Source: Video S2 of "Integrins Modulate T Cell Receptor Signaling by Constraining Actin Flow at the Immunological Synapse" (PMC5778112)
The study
The authors let T cells spread on surfaces carrying an antibody that triggers the T cell receptor (anti-CD3, OKT3), with or without the integrin ligands VCAM-1 (bound by VLA-4) or ICAM-1 (bound by LFA-1). They film the actin network at the contact and also measure receptor signalling.

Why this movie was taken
It is the anti-CD3 + VCAM-1 condition, to be compared with anti-CD3 alone and anti-CD3 + ICAM-1. A human Jurkat T lymphoma cell stably expressing GFP-actin (green) spreads on a glass coverslip coated with both proteins, which are immobilised. There is one panel, viewed at the contact with the glass. Spinning disk confocal; each frame is a rendered stack of three planes 0.25 µm apart. The methods give one stack every 1-2 s for 4 min, starting at least 3-5 min after cells were added; the exact interval for this file is not stated. Playback is 20x real time. No clock is printed. Scale bar 10 µm. The frames carry no condition label; identification rests on the file number and caption.

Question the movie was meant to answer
How does the actin network behave across the contact when the cell meets VCAM-1 together with anti-CD3, and does any movement differ between the edge and the centre?

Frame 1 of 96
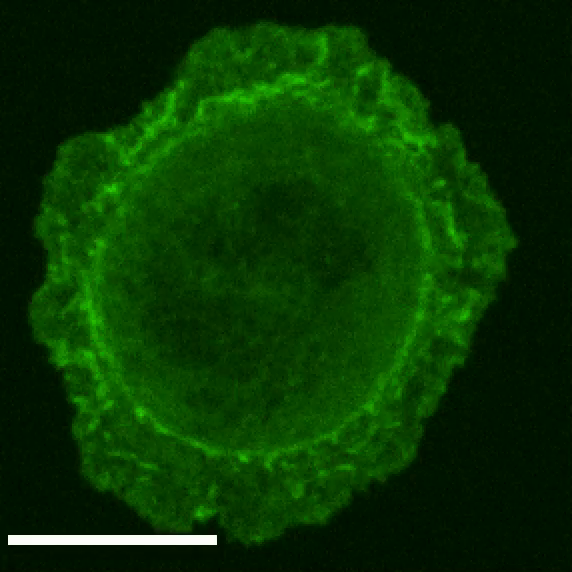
This Jurkat T cell has already built a synapse-like contact: OKT3 on the glass engages its T cell receptors, and VCAM-1 is there for VLA-4. In T cells generally, receptor signalling drives Arp2/3-dependent branching of actin at the rim. Polymerisation against the membrane, together with myosin II contraction farther in, moves the network centripetally, carrying receptor microclusters with it (PMC5560663). Integrins bound to immobile ligand can act as a clutch, gripping that flow and turning it into traction. The experiment asks whether VLA-4 engagement changes this flow, and whether rim and interior respond alike.

GFP-actin reports total actin, monomer plus filament, so only bright structure can be read as dense filaments. The cell is well spread, about 23–25 µm across. A ruffled, scalloped skirt averaging about 3.5 µm wide, which corresponds in position to the lamellipodium, surrounds it; its rounded lobes suggest local protrusion, and short ridges within it are probably folds or bundles. Inside lies a thin actin-rich ring about 16 µm across. In other Jurkat synapses this is where myosin-decorated concentric arcs (the lamella) begin, around a sparser centre (PMC4956410). The ring could be the first of those arcs, although GFP-actin labels formin-made arcs poorly (PMC5560663), or the cortex of the cell body rising off the glass, since three planes are combined. One frame cannot reveal flow.

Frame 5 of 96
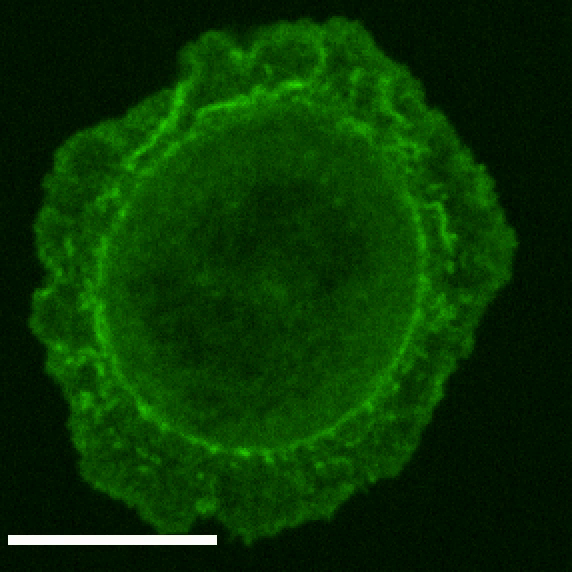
The cell keeps polymerising actin at its rim while the network behind it drifts inward. Two indentations between lobes, one on each upper flank, fill with fresh lamellipodium, so the outline there becomes smoother. This is probably Arp2/3-driven protrusion, with VLA-4 perhaps helping the new membrane hold. It isn't uniform: a cleft forms in the top margin, likely a local retraction or a ruffle lifting off, and the lower edge barely moves.

Behind the right edge, a short actin ridge shifts centripetally by about 0.3 µm while the margin beside it holds, as expected if polymerisation balances retrograde flow. Over the 4–8 s that the stated frame rate implies, that is roughly 0.04–0.08 µm/s. Around the whole cell, actin 1.5 µm behind the edge moves in at about 0.06 µm per frame and actin at the ring at about half that, so flow already slows with depth. At the upper left, patchy ridges sharpen into one strand, suggesting compaction or bundling. The ring also tightens by about 0.3 µm in diameter; actomyosin contraction could do this, but so could a shift of the rising cortex. The centre is too diffuse to follow over so few frames.

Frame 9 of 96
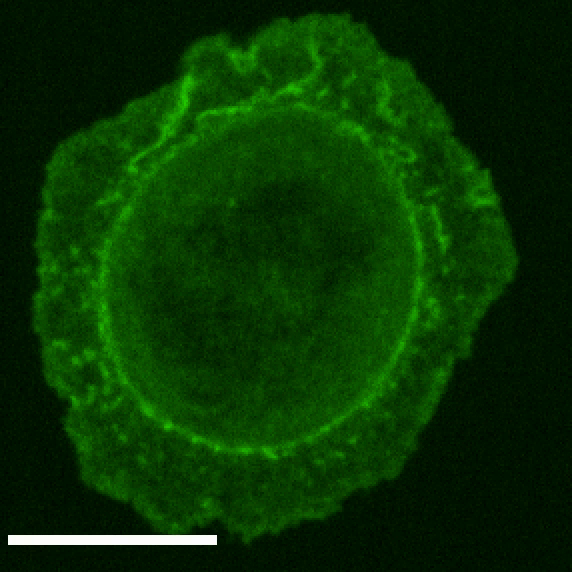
The cell keeps extending lamellipodium into the gaps of its rim. The cleft between lobes on the left flank fills by roughly half a micrometre, and the upper-left shoulder straightens, as expected if local Arp2/3 polymerisation outpaces retrograde flow there. Other rim sites hold, and the top cleft persists. As the left lobes merge, their curved actin borders break into short spots, suggesting that folded margins flatten or their filaments are remodelled.

Behind this advancing edge, the network still moves inward: the right ridge shifts centripetally by about 0.25 µm, 0.03–0.06 µm/s at 1–2 s per frame, and the long upper-left strand moves with it. Averaged around the cell, the outer lamellipodium flows at about 0.05 µm per frame and the ring zone at about 0.03, so the slowing with depth persists. A small bright ruffle also forms at the right margin.

The ring narrows from both flanks, so sideways drift alone cannot explain it; contraction or a shift of the rising cortex remains possible. One faint central spot stays nearly still, but alone it cannot establish that interior flow is slower.

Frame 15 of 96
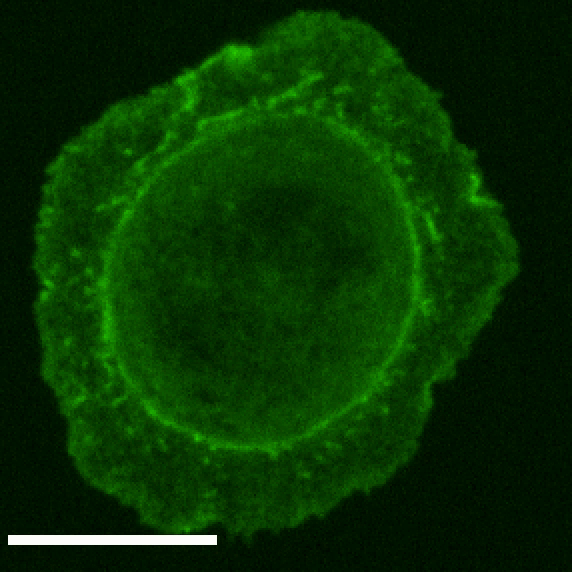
The lamellipodium keeps carrying actin inward, and the large strands now break down as they near the ring. The upper-left strand dims, fragments and closes its gap to the ring. The hooked outer end of the top strand disappears early, leaving a straighter bundle; sweeping inward and local disassembly both fit, probably with cofilin-type severing. The right ridge shortens and moves in by about 0.3 µm, roughly 0.025–0.05 µm/s if frames are 1–2 s apart.

The rim is trading protrusion for retraction. The lobe left of the top cleft pulls back by about 0.7 µm as the cleft fills, leaving a straight margin and a dense actin patch. The right margin folds inward at its brightening ruffle, and a new notch opens at the lower right beside an advancing lobe. VLA-4 grip therefore doesn't fix the whole edge.

The ring creeps inward by about 0.15 µm per side, half as far as the ridge outside it. That matches the network as a whole, which flows at about 0.05 µm per frame behind the edge and 0.02–0.03 at the ring. The faint central spot shifts little and fades; the texture around the cell's middle does not move measurably.

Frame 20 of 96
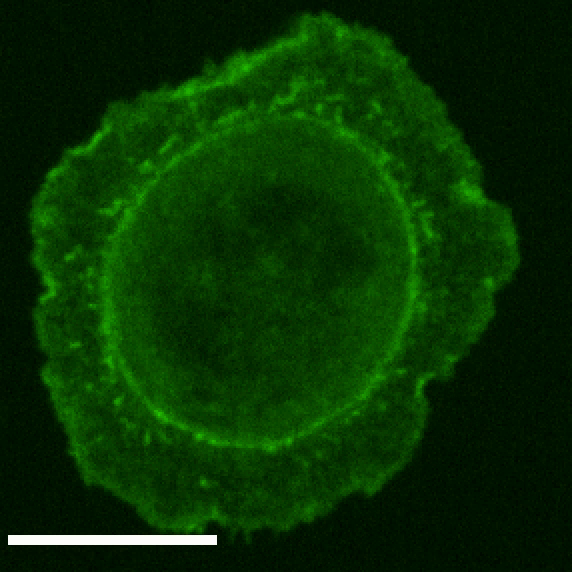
The cell now retracts in places instead of filling its gaps. The shoulder left of the top lobe withdraws by roughly 0.5 µm, and its dense actin patch lengthens into a band parallel to the margin, with small ragged projections outside it. The membrane has probably folded or its actin compacted as inward pull exceeded assembly, while polymerisation restarts ahead. The lower-right notch deepens and gains an actin-rich border, whereas the left flank bulges slightly outward.

Behind the rim, the strands keep breaking apart: the hook-like upper-left strand disperses, the long one is reduced to separate pieces, and the right ridge splits into short flecks beside the ring. One upper-left piece moves in about 0.3 µm, 0.03–0.06 µm/s at 1–2 s per frame. The pieces collect outside the ring, where flow is slower: actin moves there at about 0.025 µm per frame, against 0.045 in the outer lamellipodium. A slowing network would pile material up in this way, and filament turnover could add to it. The ring narrows slightly; faint central spots still give no reliable speed for the middle of the cell.

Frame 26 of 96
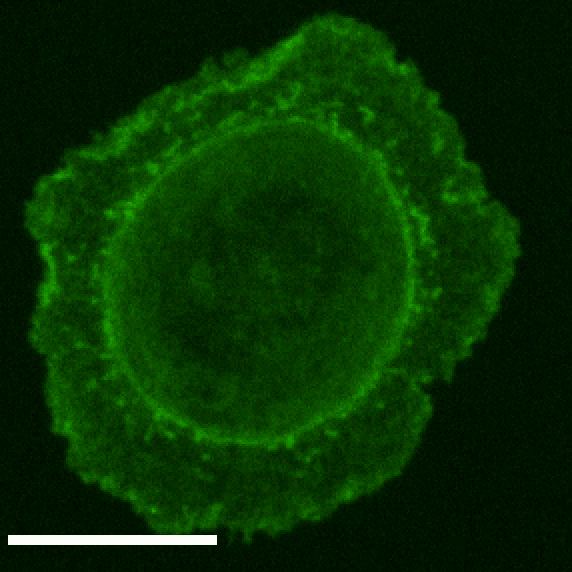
The cell runs a local retraction-protrusion cycle along its upper-left margin. The shoulder there withdraws by up to about 1 µm and its actin compacts into a band that spreads along the edge toward the left corner. Thin ragged lamellipodium then grows outside the band, leaving it behind the new margin. Inward pull probably beats assembly until fresh Arp2/3-driven polymerisation restarts at the membrane; weak or breaking VLA-4 adhesions could allow the withdrawal. A similar actin-rich concave edge lengthens on the left flank. On the right, lamellipodium fills the shallow notch and grows beside the ruffle as it folds inward, while the lower-right cleft persists.

Near the ring, a short upper-left rod moves in about 0.3 µm, roughly 0.02–0.04 µm/s at 1–2 s per frame, while the top part of the band moves farther. A retracting fold is not a pure flow marker, but the fine network agrees with it: about 0.04 µm per frame behind the edge, 0.02 at the ring and only about 0.01 two micrometres inside the ring. The ring shortens by a few tenths of a micrometre. Two faint central spots barely move, but they may not be actin bound into the contact network.

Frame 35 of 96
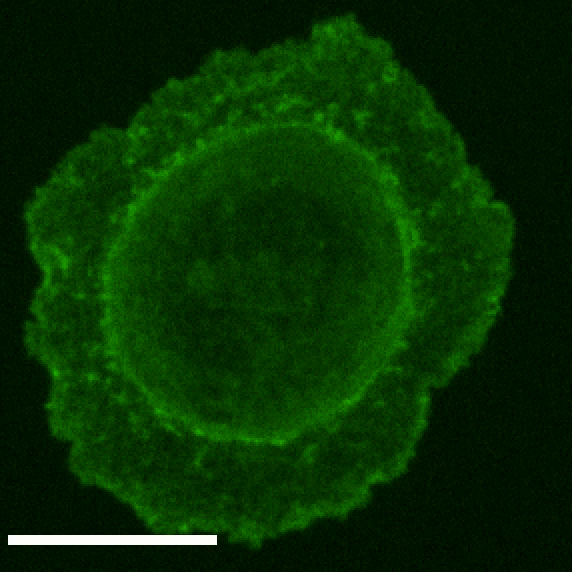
The upper-left margin completes the cycle it had started: the cell keeps building lamellipodium beyond the actin band, probably by Arp2/3 branching at the membrane, while the band is carried inward and breaks into patches. Near the top lobe it moves centripetally by roughly 0.7 µm as the margin outside gains a few tenths of a micrometre, about 0.04–0.07 µm/s at 1–2 s per frame; its middle part, closer to the ring, moves only about 0.3 µm. Assembly now beats inward flow. The advance is uneven: two lobes grow past a lagging point that becomes an actin-lined cleft, perhaps where membrane stays tethered or folded.

The left flank repeats the sequence on a smaller scale, its actin-rich concave edge becoming a hooked strand just behind new lamellipodium. On the right, the ruffle disperses and its notch smooths, while flecks beside the ring become hard to separate from it.

The ring narrows by only about 0.2 µm. The network keeps its gradient, at about 0.04 µm per frame behind the edge, 0.015 at the ring and less inside it, while the texture at the cell's middle stays still. Movement therefore continues inside the ring but fades toward the centre.

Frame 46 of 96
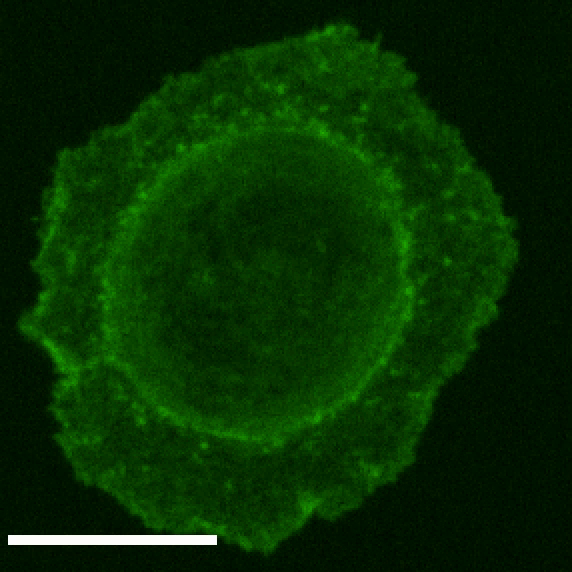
The cell shifts its retraction to the left flank, where the rim pulls in unevenly. The lobe above the flank's hooked strand withdraws by about 1 µm, its margin compacting into an actin-rich line. Lower down, one tip holds while the notch beside it sinks about 0.7 µm, stretching an actin-dense edge between them. The tip may be held by VLA-4 or OKT3 bonds and the edge drawn taut by myosin II, but neither is labelled. Scattered patches then line up as a bridge from notch to ring, perhaps a tension-bearing bundle. A similar cleft opens in the lower margin, while lamellipodium fills the upper-left and lower-right clefts.

The hooked strand moves in about 0.4 µm (0.02–0.04 µm/s at 1–2 s per frame), fastest at first. Upper-left band remnants become puncta outside the ring. The ring as a whole looks almost fixed, but it begins to split along its right side: an inner arc keeps moving toward the centre while an outer border stays behind. Inside the ring the network creeps at about 0.01 µm per frame, a quarter to a third of its speed behind the edge, and the middle of the cell remains still.

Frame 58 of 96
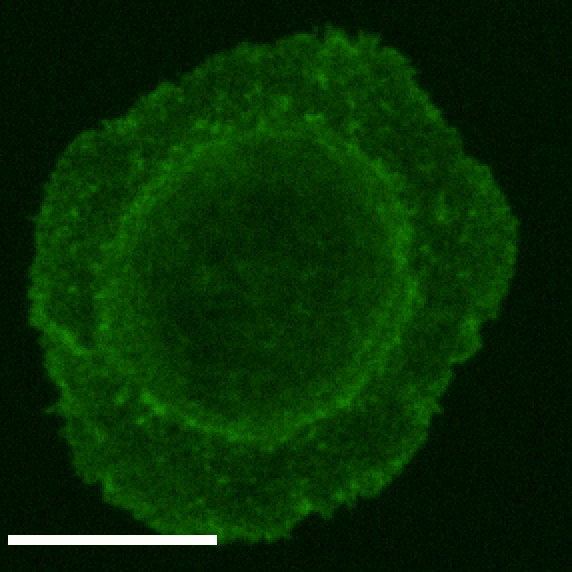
The cell reverses the left-flank retraction and rebuilds lamellipodium on both sides of the formerly held tip. Above the tip, the concave margin fills out and its actin-rich line disperses into patches; below, the notch fills, leaving the dense oblique edge behind the new margin as an internal strand. Assembly again outruns inward flow there. The tip itself blunts and withdraws steadily by about 0.5 µm, 0.02–0.05 µm/s at 1–2 s per frame, so any VLA-4 or OKT3 anchorage was temporary. The bridge from notch to ring is dense at first and parts about midway, while the tip keeps withdrawing at a similar pace; pull through the bridge may have helped early but was not needed later.

Elsewhere, the pointed lower lobe retracts while a notch deepens on the lower right, keeping rim turnover local.

The thin ring now visibly doubles on its right and lower-right side. An inner arc travels about 0.35 µm toward the centre, 0.015–0.03 µm/s, while the outer border moves less, so the band between them widens. Actomyosin arcs contracting inward as new actin collects at the border would do this; a cortex changing height could mimic it. The left part of the ring grows fainter and more diffuse.

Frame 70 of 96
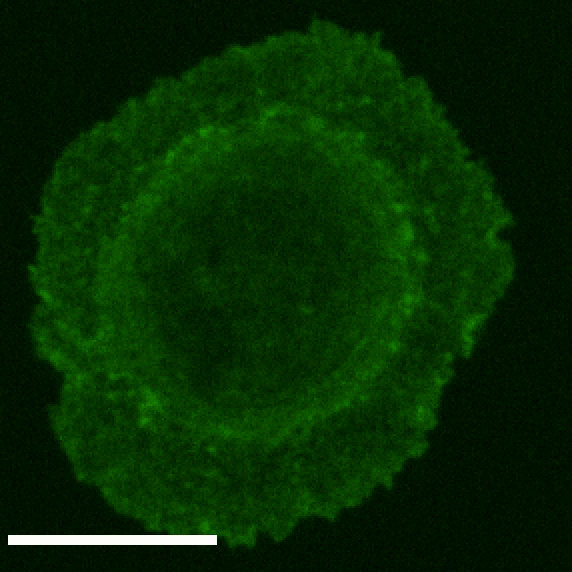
The cell rebuilds its left flank as two lobes, one on either side of a pinned notch. The lobe above advances by a few tenths of a micrometre and the one below engulfs a small spike, probably as Arp2/3-driven assembly resumes. An actin line that forms along the notch early on weakens by the end. On the right margin a new actin-lined cleft opens while the nearby rim pulls back slightly.

Behind the rim, the left flank's oblique strand loses its outer part, and its inner end becomes a small hook that almost stops beside the ring. Upper puncta largely disappear, by turnover or merging; one short piece moves in, then stalls as an arc at the ring's top. The lower-left flecks barely move.

The ring is now a broad beaded zone instead of a line. On the right its inner arc moves in by another 0.2–0.3 µm, while the beads mark an outer border that stays put. Material thus halts at the border in some sectors and creeps inward through it in others, at about 0.007 µm per frame, against 0.025 behind the edge. The rim stays sharp, so general focus loss is less likely, though a change in cortex height remains possible. The middle of the cell hardly moves.

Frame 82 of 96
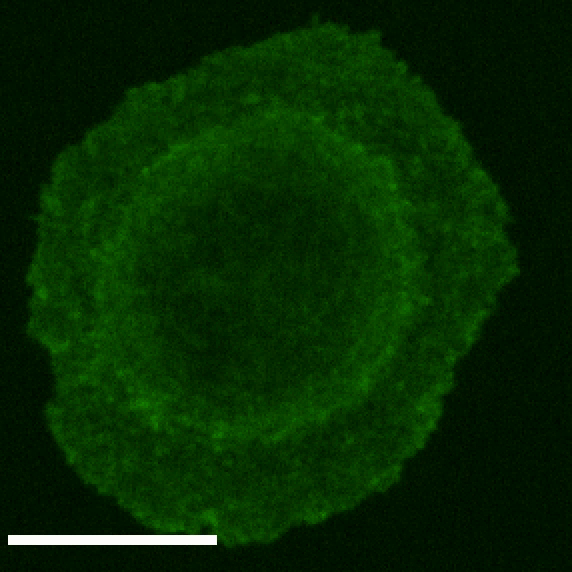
The cell is now mostly rebuilding and smoothing its rim, with actin assembly slightly ahead of inward flow. Lamellipodium closes the actin-lined cleft on the right margin, and the ruffle below it disperses as the edge straightens. The upper-left shoulder advances by a few tenths of a micrometre, and the left-flank notch becomes shallower without closing. A small actin-dense indentation persists at the lower margin, so turnover is still local. Arp2/3 branching is the likely driver; VLA-4 grip could help by holding new membrane in place.

Inward flow behind the edge is down to 0.02–0.025 µm per frame. Just outside the ring, the lower-left flecks rearrange along its border but make little centripetal progress, and a spot below them shifts only about 0.2–0.3 µm, mostly sideways. The left hook disperses nearby, so stalling and filament turnover both fit. The outer border keeps its diameter while the inner arc on the right still creeps in, by only about 0.1 µm. The right-hand beads blur late and rather abruptly, so a small focal change may contribute to their loss. The middle of the cell shows no measurable movement.

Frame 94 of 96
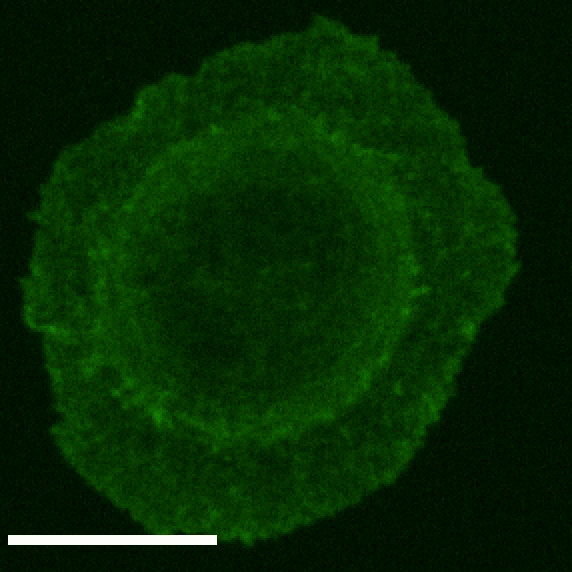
The cell goes on remodelling its rim locally, without net spreading. The upper-left shoulder gives back up to half a micrometre, leaving stepped notches with an actin-dense border. The right lobe broadens, the lower indentation fills, and the left-flank notch becomes shallower as the lobe corner below it recedes. Beneath the upper left lobe, a dense actin line extends inward from the margin, probably a fold or bundle. Arp2/3-driven assembly and inward pull appear to trade dominance from site to site; VLA-4 grip may set where the rim holds, but adhesions are unlabelled.

At the ring, the lower-left flecks sharpen into a jagged fringe while their brightest spot moves in by less than 0.2 µm, and short spikes appear along its outer border. Most actin here stalls or turns over, but not all: the inner arc on the right still advances by about 0.1 µm inside a border that keeps its place. The ring partly resharpens, so its earlier blurring was not steady disassembly. Flow behind the edge is now about 0.02 µm per frame, a third of its opening value, and about 0.005 at and just inside the ring. Slowing from edge to centre is therefore measured here; VCAM-1's contribution needs the comparison conditions.

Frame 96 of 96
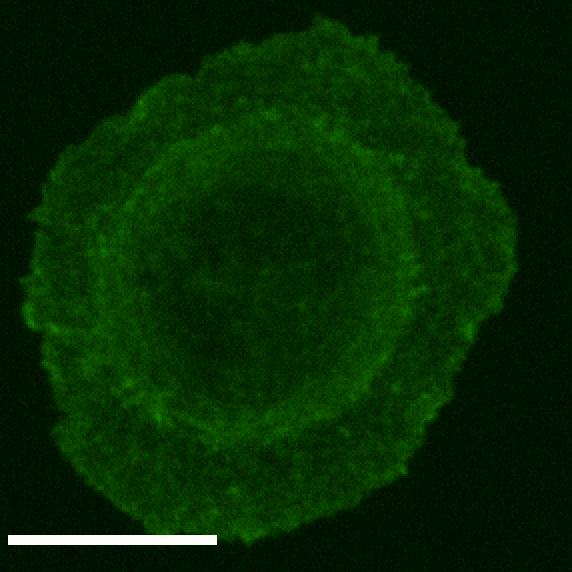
The cell holds its overall shape over these last two frames, with rim turnover still balanced and local. The stepped upper-left shoulder rounds off slightly, and a small corner pushes out at the lower right by about 0.2 µm. Brief Arp2/3-driven assembly could do this, but at 2–4 s such changes are close to frame-to-frame variation. Beneath the left lobe, the actin line from the notch remains and its inner part now reads as a thin strand reaching toward the ring, probably a fold or bundle.

The lower-left fringe, its brightest spot and the ring itself stay put, as expected for actin that has slowed at the ring, though so short an interval is weak evidence. The movie thus ends with slow inward flow behind the edge, about 0.02 µm per frame, falling to a few nanometres per frame at and inside the ring and to nothing detectable in the middle. A role for VLA-4 in this remains a hypothesis until compared with anti-CD3 alone and anti-CD3 + ICAM-1.

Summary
A spread Jurkat cell holds its contact in a dynamic steady state: rim actin assembly, probably Arp2/3-driven, offsets inward flow and local retraction. The contact stays 23–24 µm across and its area changes by only 1–2%. At 1–2 s per frame, the film lasts roughly 1.5–3 min.

Early on (frames 1–15, to about 15–30 s), lamellipodium fills gaps between lobes, while coarse actin strands move inward at roughly 0.03–0.08 µm/s and break up. The thin inner ring narrows from about 16.4 to 14.7 µm by frame 35, so the skirt outside it widens from 3.5 to 4.4 µm without the cell spreading. In frames 15–35 (to about 35–70 s), the upper-left margin retracts, compacts its actin into a band, then regrows beyond it as the band moves inward and fragments. The left flank repeats retraction and regrowth in frames 35–70 (to about 70–140 s). From about frame 35–45 the ring splits on its right side: an inner arc keeps moving toward the centre while an outer border stays, so the line becomes a broad, beaded zone. Inward flow behind the edge falls to about a third of its opening speed by the end. VLA-4 could act as a clutch, but the movie shows neither integrin nor force.

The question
On anti-CD3 + VCAM-1, the network turns over locally at the rim and moves centripetally, and movement does differ between edge and centre. Flow is fastest 1.5–2 µm behind the edge, averaging 0.03 µm per frame (0.015–0.03 µm/s). It drops to about 0.012 at the ring, 0.007 two micrometres inside it and 0.002 or less within 3 µm of the centre. Each zone from the ring outward slows over time: behind the edge from about 0.046 to 0.023 µm per frame between the first and last thirds, at the ring from 0.027 to 0.007. Inner arcs on the right creep at about 0.017 µm per frame, so the interior is slow, not uniformly stalled. The innermost signal is faint and may not belong to the contact network.

Slowing with depth is not special to VCAM-1. The anti-CD3-alone movie shows it too, and in other Jurkat cells on anti-CD3 flow falls from about 0.1 µm/s at the edge to near zero at the actin-depleted zone (PMC4956410). What differs is the edge speed: peak flow is about 0.10 µm per frame on anti-CD3 alone and 0.11 in its vector control, against 0.03 here and in the VCAM-1 vector control. A two-fold uncertainty in frame interval cannot explain a three-fold gap. Earlier work also suggested that VLA-4 engagement slows flow in a T cell line (PMC6156151). With one cell per movie, this supports a VLA-4 brake without proving it. The ICAM-1 movie could not be compared without its interval.

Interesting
1. The rim retracts and regrows in separate sectors, leaving actin-dense bands behind new lamellipodium. Retraction and compaction may precede renewed Arp2/3 assembly. The sequence is clear; the mechanism is a guess. Edge kymographs with labelled Arp2/3, and CK-666 treatment, would test it.

2. The ring first narrows, then splits into an inward-moving arc and a fixed border while the outer contact stays constant. Actomyosin arcs may contract inward as new actin collects at the border, or the rising cortex may change height. The VCAM-1 vector control also shows several concentric arcs inside a punctate rim, which favours arcs. I am confident of the split but not of its cause, because three planes are combined and GFP-actin labels arcs poorly (PMC5560663). TIRF with labelled myosin II and membrane, plus Y-27632 or blebbistatin (a non-phototoxic form), would separate these.

3. Coarse early strands give way to finer texture as flow slows. The anti-CD3-alone movies slow much less, so growing VLA-4 engagement is one guess; falling receptor drive or light damage are others. Signal loss of about 40%, perhaps bleaching, exaggerates the change in texture. Longer films at lower light, VLA-4 blockade and talin suppression would help.

